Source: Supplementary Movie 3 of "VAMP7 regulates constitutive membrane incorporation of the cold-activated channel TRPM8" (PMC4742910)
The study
The authors use TIRF microscopy, which lights only a thin layer next to the coverslip (penetration depth about 90 nm), to study how TRPM8 is transported inside cells and towards the plasma membrane. They combine this with functional tests in cells and mice.

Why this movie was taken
It is a TIRF photobleaching experiment. HEK293 cells co-express TRPM8-mCherry (red) and LAMP1-GFP (green; LAMP1 is commonly used as a lysosome marker). Fluorescence in the layer near the glass is selectively bleached, and the same area is then followed. The caption names no drug. The view is a single two-colour overlay; overlap looks yellow or orange. The two colours are taken one after the other, about 150 ms apart, so a fast object carrying both can appear as offset red and green spots. The methods give 500 ms between images; no clock is printed, and the frame of the bleach is not stated. Scale bar 5 µm.

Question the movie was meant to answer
What happens to the TRPM8 and LAMP1 signals near the coverslip after bleaching, and how do the two relate?

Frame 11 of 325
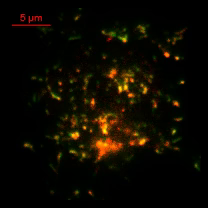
TRPM8, a cold- and menthol-activated cation channel, can carry current across the plasma membrane only after membrane carriers bring it there from internal stores. In this HEK293 cell, TRPM8-mCherry reports the channel and LAMP1-GFP reports membranes carrying a protein typical of late endosomes and lysosomes, though overexpressed LAMP1 may also occupy other transport carriers. TIRF shows only organelles within roughly 90 nm of the adherent membrane. An opening card labels this the pre-bleach recording, so this is the resident pool. Bleaching the layer should silence it, and returning signal would come mainly from unbleached carriers arriving from deeper in the cell or from the sides.

Both proteins populate the cell base abundantly, mostly in discrete puncta and short tubules. Many hold both markers, so much of the near-membrane TRPM8 is on or beside LAMP1-bearing compartments, but the ratio varies: some peripheral tubules are LAMP1-rich, while a compact assembly about 3–4 µm across is TRPM8-rich, probably crowded organelles or a reservoir. A diffuse TRPM8 haze surrounds that assembly and thins toward the edge. It could be surface channel, unresolved vesicles or light from deeper organelles, and because the background is cut to black, a thin, even surface pool might not show. Paired offset spots could be moving carriers or neighbouring organelles; one frame cannot show fusion.

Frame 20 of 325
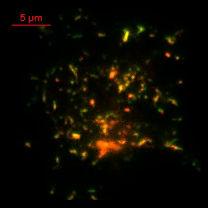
The cell is still moving TRPM8 along its base, and the near-membrane pool has not been bleached: both markers remain strong across these roughly 4.5 s. The organelles fall into two behaviours. The TRPM8-rich assembly and the clusters beside it barely shift, so they are probably tethered, crowded or confined. Many peripheral carriers shift, turn or change shape within seconds. One LAMP1-bearing tubule at the cell's flank swings and travels, another long one comes into view, and a scattered group near the edge resolves into a compact rod carrying both proteins.

Such directed, elongated motion suggests motor-driven transport on microtubules, though axial movement through the thin TIRF layer could also make carriers appear. TRPM8 and LAMP1 mostly keep company on these mobile structures, which supports shared carriers. A compact TRPM8-rich spot that appears above the main assembly and relocates has little obvious LAMP1, so the association is not uniform. No fusion with the plasma membrane is evident.

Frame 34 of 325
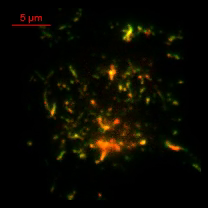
The cell keeps remodelling and moving its near-membrane TRPM8 pool over these 7 s, with no bleach yet: both markers stay strong. The main TRPM8-rich assembly holds its place, while the cluster above it rearranges from a branched group into a V with a TRPM8-rich spot at one tip. Beside the assembly, a compact carrier holding both proteins loosens over several seconds into a thin, tubule-like trail. Along the left flank, a long LAMP1-bearing tubule appears and comes to lie against a shorter rod carrying both proteins. Such shapes suggest membranes being pulled along microtubules, though neighbouring vesicles lining up could look the same.

Some TRPM8-rich spots stay put, probably tethered; one above the assembly persists, then fades late. That could be departure from the evanescent layer or fusion, but no spreading of TRPM8 into the surface membrane is visible. At the right edge, an elongated carrier becomes markedly TRPM8-rich, with LAMP1 at its ends, so the two proteins share structures in unequal proportions.

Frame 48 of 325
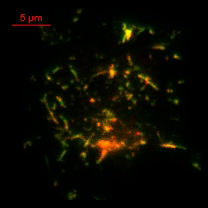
The cell is drawing its TRPM8-bearing compartments into long tubules near the membrane, with no bleach yet. A static body in the upper cell, rich in both proteins, gains a curved process about 2.5 µm long within about 2.5 s and keeps it; TRPM8 is strong near its base, with more LAMP1 toward the tip. Motors pulling membrane from an anchored organelle could produce this, as could a pre-existing tubule settling into the TIRF layer. To its right, a thin tubule builds into a rod over 3 µm long, with LAMP1 along it and TRPM8-rich spots midway, so cargo is uneven within one apparent carrier or several aligned ones.

Above the main assembly, the V breaks into puncta while a LAMP1-bearing mesh emerges beside it, suggesting that it was a cluster of separable organelles. The main assembly and one isolated TRPM8-rich spot stay put, consistent with tethering. No TRPM8 burst or spread marks fusion.

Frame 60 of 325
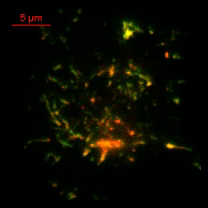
The cell keeps reshaping TRPM8/LAMP1 tubules over these 6 s, still with no bleach, and cargo moves both ways inside them. In the rod near the right edge, the TRPM8 peak first slides about 1 µm inward within 1 s, then comes back about 0.7 µm outward and gathers into a compact body with a thin tail. In the upper cell, the long rod bends into an arc and draws in its lower end, which finishes as a spot carrying both proteins. Opposing motor pull and membrane tension could do this, though part of a tubule may simply have left the TIRF layer. At the left edge, a hooked punctum gives way to a tubule about 3 µm long with a TRPM8-rich inner tip.

Above the main assembly, the LAMP1-bearing mesh fades while TRPM8-rich spots persist, and two of these end as one, by merging or close packing. At upper right, a TRPM8-rich spot brightens within about 1 s at a site that has already held such a spot for long stretches, with dark gaps of 1–2 s. It then dims and brightens again in place. That looks like repeated docking, or one tethered carrier bobbing in and out of the TIRF layer; no spread indicates fusion.

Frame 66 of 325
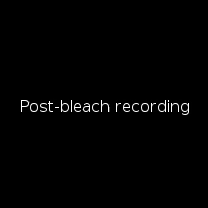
The cell itself is not visible here: a title card announcing the post-bleach recording replaces it, so this blackness is not loss of TRPM8 or LAMP1. The card does confirm that the behaviour followed so far, including tubule extension, shortening and regrouping, belongs to the pre-bleach state. The bleach is not shown, and the time it took is unknown, so frame number no longer gives reliable biological time across this break.

Bleaching destroys fluorophores, while the TRPM8 channels and LAMP1 membranes should largely remain in place and probably keep moving unseen. That makes the next images informative: discrete puncta or tubules carrying both markers would suggest shared carriers arriving from deeper or lateral unbleached stores, whereas TRPM8 without LAMP1 would point to a separate route. The anchored TRPM8-rich assembly is a useful test, since it should stay dim if it exchanges little and was fully bleached.

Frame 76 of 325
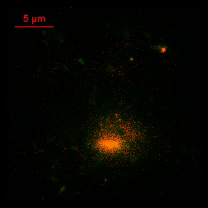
Bleaching has stripped the cell base of nearly all its visible TRPM8 and LAMP1 in this first image of the new recording. The peripheral puncta and tubules are gone or faint, though the now-dark organelles are probably still there. The loss is larger than it looks: the grain is about twice as coarse at equal brightness as before, which suggests that the picture is stretched roughly four-fold.

Against this dark background a few carriers stand out. At upper right a compact TRPM8-rich spot has LAMP1 beside it and trailing about 1 µm inward, a smaller spot nearby carries both proteins, and some faint puncta are mainly LAMP1. These are probably carriers newly arrived from unbleached stores, although incomplete bleaching is possible. The offset could reflect movement between the two exposures or uneven cargo along one carrier.

Both markers survive best in a broad glow where the TRPM8-rich assembly lay. Allowing for the stretch, the glow probably keeps only a fraction of the assembly's earlier brightness. Its blurred edge suggests light from a deeper unbleached reservoir, so my test that the assembly should stay dim is less clean than I proposed. The surrounding grain is noise, not vesicles. No fusion is evident.

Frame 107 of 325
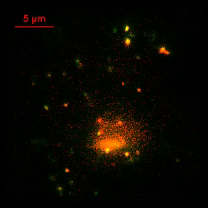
The cell is restocking its base with fluorescent TRPM8: over about 15.5 s, discrete puncta appear at the periphery and around the deep glow, and the visible TRPM8 spots more than double in number. Residual unbleached signal cannot easily explain them, since they emerge at sites that were dark. Many carry both markers. At the top of the cell a TRPM8-rich spot gains LAMP1 within about 2 s, and a second TRPM8-rich spot appears about 1.5 µm above it some 3 s later, vanishes for about 2 s and returns, later with LAMP1. The two look more like separate arrivals than one body splitting, though an unseen link cannot be excluded. This favours shared carriers, though some spots show little LAMP1.

Sharp spots build up at the rim of the glow, whose centre is too bright on this display to resolve. One TRPM8-rich spot leaves its upper edge, travels about 2 µm outward within 3 s, then stays nearly still, as expected for motor-driven delivery followed by tethering; it is the clearest hint that the deep reservoir supplies carriers.

Diffuse TRPM8 between the spots rises too, roughly two-fold, while diffuse LAMP1 rises less. Channel reaching the surface, tiny unresolved vesicles, deeper light or fluorophores leaving a dark state could each do this; reversible photoswitching of GFP and other tags is known to distort such recoveries [PMC4169462]. No single fusion event is seen.

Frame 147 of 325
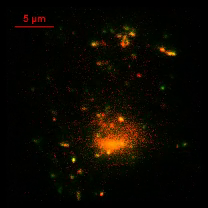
The cell goes on restocking its base over roughly 20 s: TRPM8 spots at the periphery increase by about half again, and a few of the refilled carriers lengthen, though tubules remain far fewer than before bleaching. At the top, the two bright bodies give way to several puncta within a few seconds, then a branched cluster carrying both proteins. New arrivals, division, or both could explain this. At upper right, the anchored pair lengthens to over 2 µm as its outer part becomes a LAMP1-containing rod. Left of the deep glow, another rod with both markers appears and holds for over 6 s.

Other carriers come and go; several show TRPM8 and LAMP1 side by side, probably moving between exposures. At the right edge, a TRPM8-rich spot becomes a short rod, then separate TRPM8 and LAMP1 spots about 1 µm apart, through motion or possibly cargo separation. One spot below the top cluster keeps little LAMP1 for about 16 s, so overlap remains incomplete.

The glow persists. Diffuse TRPM8 between the spots keeps rising, more slowly than at first, out to the cell's edge. Its slow build-up alongside the carriers fits delivery of channel, but unresolved vesicles and deeper light remain possible, and no single spot is seen to fuse and spread.

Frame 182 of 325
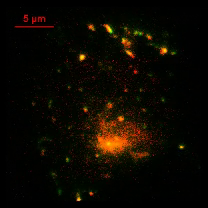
The cell keeps supplying fluorescent carriers to its base and draws some into tubules, over about 17.5 s. At the top, a new double-marked rod beside the cluster becomes joined to it by a thin tubule, so that a span of about 3 µm carries both markers within roughly 9 s; the shaft then fades, leaving the bright outer end. The cluster grows a fainter TRPM8-containing tail, which ends as a separate, bright rod. A tubule pulled between two bodies and then broken could explain this, though parts moving in or out of the TIRF layer could mimic it. LAMP1-bearing puncta and thin links come to join this region to the upper-right pair, perhaps along a shared microtubule track, while that pair's inner spot brightens and compacts.

On the right flank a rod carrying both proteins appears, turns and is gone within about 6 s. A bright double-marked body arrives at upper left in the last 2 s, and a blurred TRPM8-rich tubule emerges beside the deep glow. The spot at the glow's upper edge stays put, probably tethered.

Diffuse TRPM8 has nearly stopped rising, so whatever fills the space between carriers is approaching a steady level. No single spot spreads as if fusing.

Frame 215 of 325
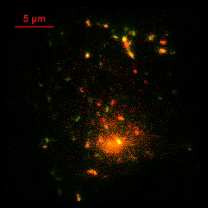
The cell now appears to sort TRPM8 from LAMP1 as it remodels its tubules, over about 16.5 s. Left of the upper-right pair, a small carrier lengthens into a rod within 2.5 s, its outer end richer in TRPM8. It then resolves into a double-marked spot and a TRPM8-rich spot, which end about 1.6 µm apart. Fission with uneven cargo sorting would explain this better than the exposure delay, because the difference persists, although two overlapping carriers could also separate this way.

Below the top cluster, the double-marked rod extends until its tip meets the LAMP1-poor spot. As the tubule shortens, the spot goes with it, then returns about 1 µm within 2.5 s to its old site, still LAMP1-poor. This looks like transient contact or tethering without obvious mixing. The rod and cluster now form a nearly continuous tubule.

A sharp double-marked spot appears over the deep glow and persists, probably a carrier reaching the membrane. The restocking is levelling off: signal in peripheral carriers is close to its highest since the bleach and diffuse TRPM8 has stopped rising, as if arrivals and losses now nearly balance. Imaging itself also bleaches carriers, so the balance need not be purely biological, and no fusion is shown.

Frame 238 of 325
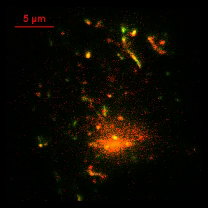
The cell keeps pulling its restocked carriers into tubules and rearranging those beside the deep reservoir, over about 11.5 s. Below the top cluster, the double-marked tubule holds its length for some seconds, then its tip advances about 1.3 µm within 2 s and stops beside the LAMP1-poor spot. Such a burst and stall fits a motor pulling membrane up to an attachment site. The spot stays at that site and dims only gradually, still with little LAMP1. Photobleaching or slow withdrawal from the TIRF layer would do this; the movie gives no sign that it joined the tubule.

At upper right, a TRPM8-rich tubule spans the gap between the pair's lower spot and the carrier to its left within the last 2 s, by new contact or by descent into view. The TRPM8-rich spot from the apparent fission stays outside it.

Over the glow, the double-marked spot is joined by a second, then one persists while the glow stretches sideways as carriers align at its flanks. Crowding could explain this, and no spread of TRPM8 indicates fusion.

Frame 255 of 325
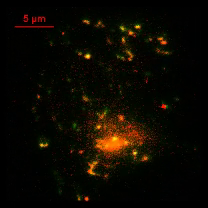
The cell now pulls back some of the tubules it had just extended, while carriers keep arriving near the membrane. Below the top cluster, the double-marked tubule holds its reach for about 3 s, then its tip recedes roughly 1.5 µm over the next 4-5 s, leaving a short hook. The LAMP1-poor spot does not follow; it remains faintly where it was for several seconds more. The contact was therefore temporary and the two were probably separate organelles. Motor release and membrane tension could explain the retreat, as could part of the tubule lifting out of the TIRF layer. The upper-right bridge breaks within about 1.5 s into TRPM8-rich spots and a thin tubule, so that contact was brief too.

Below the reservoir, a TRPM8-rich tubule compacts, then reopens as a curve with LAMP1 more evident. Double-marked carriers build up at the reservoir's lower right. At the cell's lower edge, a TRPM8-rich, LAMP1-poor spot arrives and stays over 5 s, probably tethered. On the right flank another appears last, with LAMP1 offset beside it, probably from motion between exposures. No TRPM8 spread indicates fusion.

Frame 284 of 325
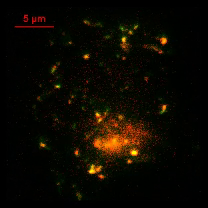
The cell now gathers several carriers into compact bodies near the membrane, over about 14.5 s. At the reservoir's lower right, the small double-marked spot brightens sharply within about 2.5 s and rounds up, while the TRPM8-rich spot about 1.5 µm away disappears. Merging or docking of the two would explain this, but so would a larger carrier dropping into the TIRF layer. The upper-right pair closes into one bright body within roughly 5 s and stays so. Below the reservoir, the curved tubule straightens into a bright rod, shortens, then forks, like an organelle pulled from several points.

The TRPM8-rich spot at the lower edge is gone within about 5 s, so its tethering was brief. On the right flank, the first spot moves about 1.4 µm inward and fades; a double-marked carrier later occupies the same site. Two carriers holding both proteins reach the left side in the last 2.5 s. These losses show no spread of TRPM8, so departure remains as likely as fusion.

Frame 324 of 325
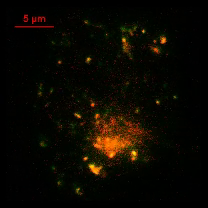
By the end of the recording, the cell is still delivering and reshaping carriers that hold both proteins, about 20 s after the last view. On the right flank, a LAMP1/TRPM8 carrier stretches away from a spot that stays behind and moves about 3 µm to the reservoir's side within 8 s. It lingers there, fading and brightening again, and is gone some 6 s later. Fission or two overlapping carriers could explain the separation. At the reservoir's lower right, a TRPM8-rich spot closes onto the bright double-marked body within 10 s, yet both stay distinct for the next 10 s, favouring docking over merger. The forked organelle below compacts, and the top tubule re-extends to about 2.5 µm within 4 s. At upper left, a rod resolves into two spots; the TRPM8-rich one persists after its LAMP1-bearing partner disappears, again suggesting uneven sorting.

The base remains sparser than before bleaching, with about a third as many elongated carriers. Bright TRPM8 carriers mostly have LAMP1 on or beside them, supporting largely shared transport. Diffuse TRPM8 stays near the level it had reached by mid-recording, without a further rise. That haze could include channel in the surface membrane, but the movie cannot separate it from unresolved vesicles or deeper light, so it shows resupply near the membrane and not proven channel insertion.

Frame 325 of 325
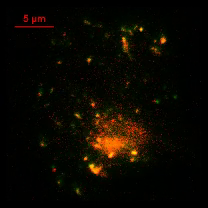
The cell changes little in this last half second, so its final state is a partly restocked base: anchored bodies around the persistent deep reservoir, with scattered carriers beyond. The bright double-marked body at the reservoir's lower right and its smaller neighbour remain separate, still favouring docking over merger, and the forked organelle and top tubule hold their shapes.

On the right flank, a spot that held both markers together now shows TRPM8 and LAMP1 about 0.4 µm apart. A carrier starting to move between the two exposures would do this; at 150 ms that means nearly 3 µm/s, fast but plausible for motor transport. Separation of cargo is possible, but one frame cannot show it. At the lower left, TRPM8 signal appears beside a faint LAMP1 spot, perhaps a carrier just arriving, though this could be flicker. Diffuse surface TRPM8 does not rise, so insertion into the membrane remains undemonstrated.

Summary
TRPM8 must be carried to the plasma membrane to conduct there. This HEK293 cell keeps TRPM8 near its base mostly in puncta and tubules, many bearing LAMP1. Before bleaching (25 s of recording, frames 11–60), a TRPM8-rich assembly held still while peripheral carriers moved, lengthened into tubules up to about 3 µm and shortened, probably by motor pull on microtubules. Blank frames and a title card (61–75) hide the bleach and a gap of unknown length. In the first image afterwards (76), nearly all peripheral signal was gone, but a blurred glow remained where the assembly had been, probably deeper unbleached organelles. Discrete carriers then reappeared, many with both markers, within 15 s. Peripheral carrier signal climbed with a time constant near 30 s for TRPM8 and 40 s for LAMP1, and levelled off after about 60 s (frames 183–238). Diffuse TRPM8 between carriers also rose. A few carriers formed tubules again, extending, stalling and retracting within seconds, but elongated carriers stayed at about a third of their earlier number.

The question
Bleaching removed most peripheral TRPM8 and LAMP1 signal (60 against 76), and both returned as discrete carriers (107, 147), usually together. About nine in ten bright TRPM8 spots had LAMP1 within about 0.3 µm, against roughly one in ten expected by chance, before and after the bleach. This supports largely shared transport, although some spots kept little LAMP1 (115–246) and others were mainly LAMP1. On screen, TRPM8 carriers regain most of their earlier brightness, but coarser grain implies that the second half is stretched about four-fold, so true recovery may be nearer a fifth. Arrival from below and from the sides cannot be separated reliably, and incomplete bleaching may contribute to the earliest spots. Insertion into the plasma membrane is not settled. No spot was seen to fuse and spread, which at two images per second is weak evidence: fast spread could be missed, and slow channels would linger as a spot (TRPM8 particles diffuse at about 0.01 µm²/s, PMC2952625).

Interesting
1. Diffuse TRPM8 rises about three- to four-fold over the first 30–60 s, while diffuse LAMP1 rises less than two-fold (frames 76–182). It may be channel reaching the surface without LAMP1, but tiny vesicles, deeper light or dark-state recovery of the tags could do it. Confidence is high for the rise, low for the cause. A pH-sensitive tag facing outside, or surface-epitope labelling after the bleach, would test it.

2. TRPM8 and LAMP1 sometimes seem to part: a rod resolves into a double-marked spot and a TRPM8-rich spot (frames 182–215). Fission with cargo sorting would explain this, but so would overlapping carriers. Confidence is low to moderate. Simultaneous two-colour imaging with a membrane dye would test it.

3. A TRPM8-rich reservoir persists in one place, with carriers at its rim and one TRPM8-rich spot travelling about 2 µm outward from its edge (frames 84–90). It could be Golgi, recycling endosomes or clustered lysosomes. Its centre is clipped on the display, so its own gains or losses are unreadable. Confidence is moderate for persistence, low for identity and supply. Organelle markers and photoactivating TRPM8 within it would show whether it feeds the periphery.

